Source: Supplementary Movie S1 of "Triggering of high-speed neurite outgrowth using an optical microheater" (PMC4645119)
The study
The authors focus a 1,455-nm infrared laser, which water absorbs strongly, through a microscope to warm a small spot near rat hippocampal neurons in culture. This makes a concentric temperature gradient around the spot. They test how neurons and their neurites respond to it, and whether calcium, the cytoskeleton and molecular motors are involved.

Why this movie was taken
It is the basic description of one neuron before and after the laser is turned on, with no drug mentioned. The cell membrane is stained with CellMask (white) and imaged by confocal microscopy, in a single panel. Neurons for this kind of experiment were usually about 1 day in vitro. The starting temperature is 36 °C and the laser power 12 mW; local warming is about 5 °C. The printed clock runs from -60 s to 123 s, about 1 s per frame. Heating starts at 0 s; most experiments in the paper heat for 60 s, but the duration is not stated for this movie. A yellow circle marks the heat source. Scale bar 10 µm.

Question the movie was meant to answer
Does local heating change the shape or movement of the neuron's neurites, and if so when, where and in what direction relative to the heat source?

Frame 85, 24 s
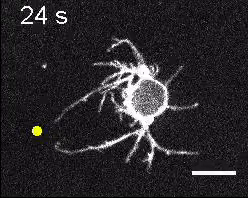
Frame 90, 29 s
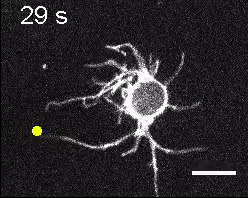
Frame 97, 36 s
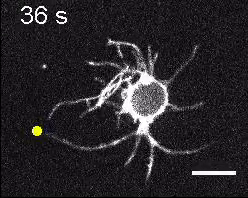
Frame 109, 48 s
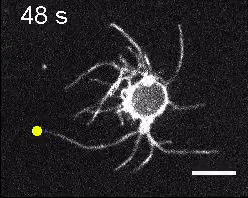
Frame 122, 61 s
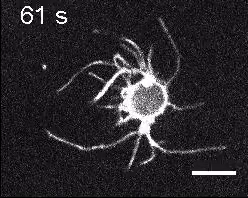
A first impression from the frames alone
The filopodium that reaches the hot spot stops there, neither crossing it nor withdrawing until the laser goes off. Seen: the tip reaches about 2 µm from the source by 29 s and stays until 60 s, while its shaft changes shape and other protrusions keep swinging. When the marker disappears at 61 s the tip is still short of the spot, so no long overshoot was hidden beneath it. Withdrawal begins within 1-2 s. Inference: the tip may be held by a balance of growth and heat-limited stalling, by adhesion, or by a physical laser effect such as thermophoresis or optical force. The prompt release after laser-off favours something that needs continuing illumination or heat over stable adhesion.

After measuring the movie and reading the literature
Neuron filament parks at laser-heated spot until switch-off
In one neuron, one thin protrusion grew to a laser-warmed point, stayed within about 2 micrometres of it for half a minute without visibly passing it, and drew back within about two seconds of switch-off; the cause is untested, and laser-driven water flow is at least as likely as a decision by the cell to stop.

The deciding tests, a displaced spot, a fixed filament and beads in the same field, cannot be run on these movies. What follows is one filament in one cell.

The event is real. A filopodium of the lower process approaches the heat source at about 0.6 µm/s and reaches it at 28-29 s. In 32 of 32 frames from 29 to 60 s its visible end lies 1.40 ± 0.17 µm from the centre, with 0.39 µm sideways jitter. Averaging those frames shows nothing on the far side, although the near side is clear. Soma brightness shows heat going off between 60 and 61 s, and the end leaves: 1.5, 2.9 and 5.3 µm at 61, 62 and 63 s. The marker hides the last 1-1.4 µm and the release is fast for one frame per second. So 'does not visibly cross' is shown, 'stops short' is not.

Nearness alone is not enough. Of two filaments that neared the spot, the other, at 3.1-3.5 µm, was gone by 39 s with the laser on.

The first reader listed stalling, adhesion, thermophoresis and optical force, but not convection. The paper's beads moved at tens of µm/s around an 11-mW source, and in Movie S6 a floating particle travels to the spot at about 6 µm/s and vanishes there. A loosely attached filopodium in such inflow would point to the spot and end there. At switch-off a curled sister filament 17 µm away lost about 10 µm of visible length within one second, beyond a trap's reach and too fast for ordinary retraction.

Evidence against this reading: two of three sister filaments kept their reach at switch-off, whole-cell motion did not jump, and the curled filament also jumped about 4 µm while heat was on. Flow is therefore a leading guess, about 38%, not a finding. The authors tested whether flow elongates neurites, not whether it positions free ones, which they left out of the direction analysis.

Ordinary biology may suffice: growth slows during heating and neurites shrink after cooling. Filopodia that appeared trapped at a laser spot are already in print (PMC4962095); what is new is one timed arrival, dwell and release.

No tip reached the spot in five other movies as sampled, so repetition is untested. Fig. 1d already shows the tip at the marker at 30 and 60 s, without comment.

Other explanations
1. Ordinary slowing of growth, then cooling shrinkage (27%). For: rate is highest in the first minute (Supp. Fig. S7); neurites shrink after cooling. Against: the stop coincides with the spot, and 2 of 3 sister filaments did not shrink at once.
2. Optical trap (12%, counted above). For: focused beam; filopodia that appeared trapped elsewhere; filopodial force at most 3 pN (abstract). Against: 12 mW; hooking starts several µm away.
3. Cell-driven stop at the warmest point, or heat-limited stall (15%). For: the length plateaus there. Against: n = 1; a second filament left at about 3 µm; no temperature plotted within about 10 µm of the spot (Fig. 1c).
4. Stable adhesion (5%). Against: prompt release.
5. Marker or focus: the last 1-1.4 µm are hidden and one plane cannot see lifting, so 'stops short' is unproved. Remaining 3%: other, including thermophoresis.

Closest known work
PMC4962095 (opened by keyword), nearest: with a TRPV1 antagonist, axons met a near-infrared spot, several grew through it, and several filopodia 'appeared to become optically-trapped'. Same: filopodia held at a laser spot. Differs: 785 nm, 80 mW, normally repulsive, no timed release reported in the passages read. What is left as new: one timed arrival, 32-s dwell and release at a strongly heating 1,455-nm spot.
PMC4645119 (source, opened): same movie, dwell visible in Fig. 1d, not described.
PMC2034605 (abstract only): filopodial force at most 3 pN; no heating.
PMC7644619 (abstract only): laser convection and thermophoresis move beads and cells; no filopodia.

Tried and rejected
Filament signal beyond the spot: none in averages, while the same measure sees the near side. Whole-cell motion jump at laser-off: none, against a cell-wide flow release. Distal brightness as a lifting test: too noisy. Automatic tracking of the right branch, the curled filament and the second filament has outliers (e.g. a check at 47 s, a check at 58 and 61 s), so these were checked by eye. Automatic particle tracking in Movie S6 was clean only for one particle (frames 79-91). Movie S8, with beads, could not be opened (five-movie limit); its published plot was used.

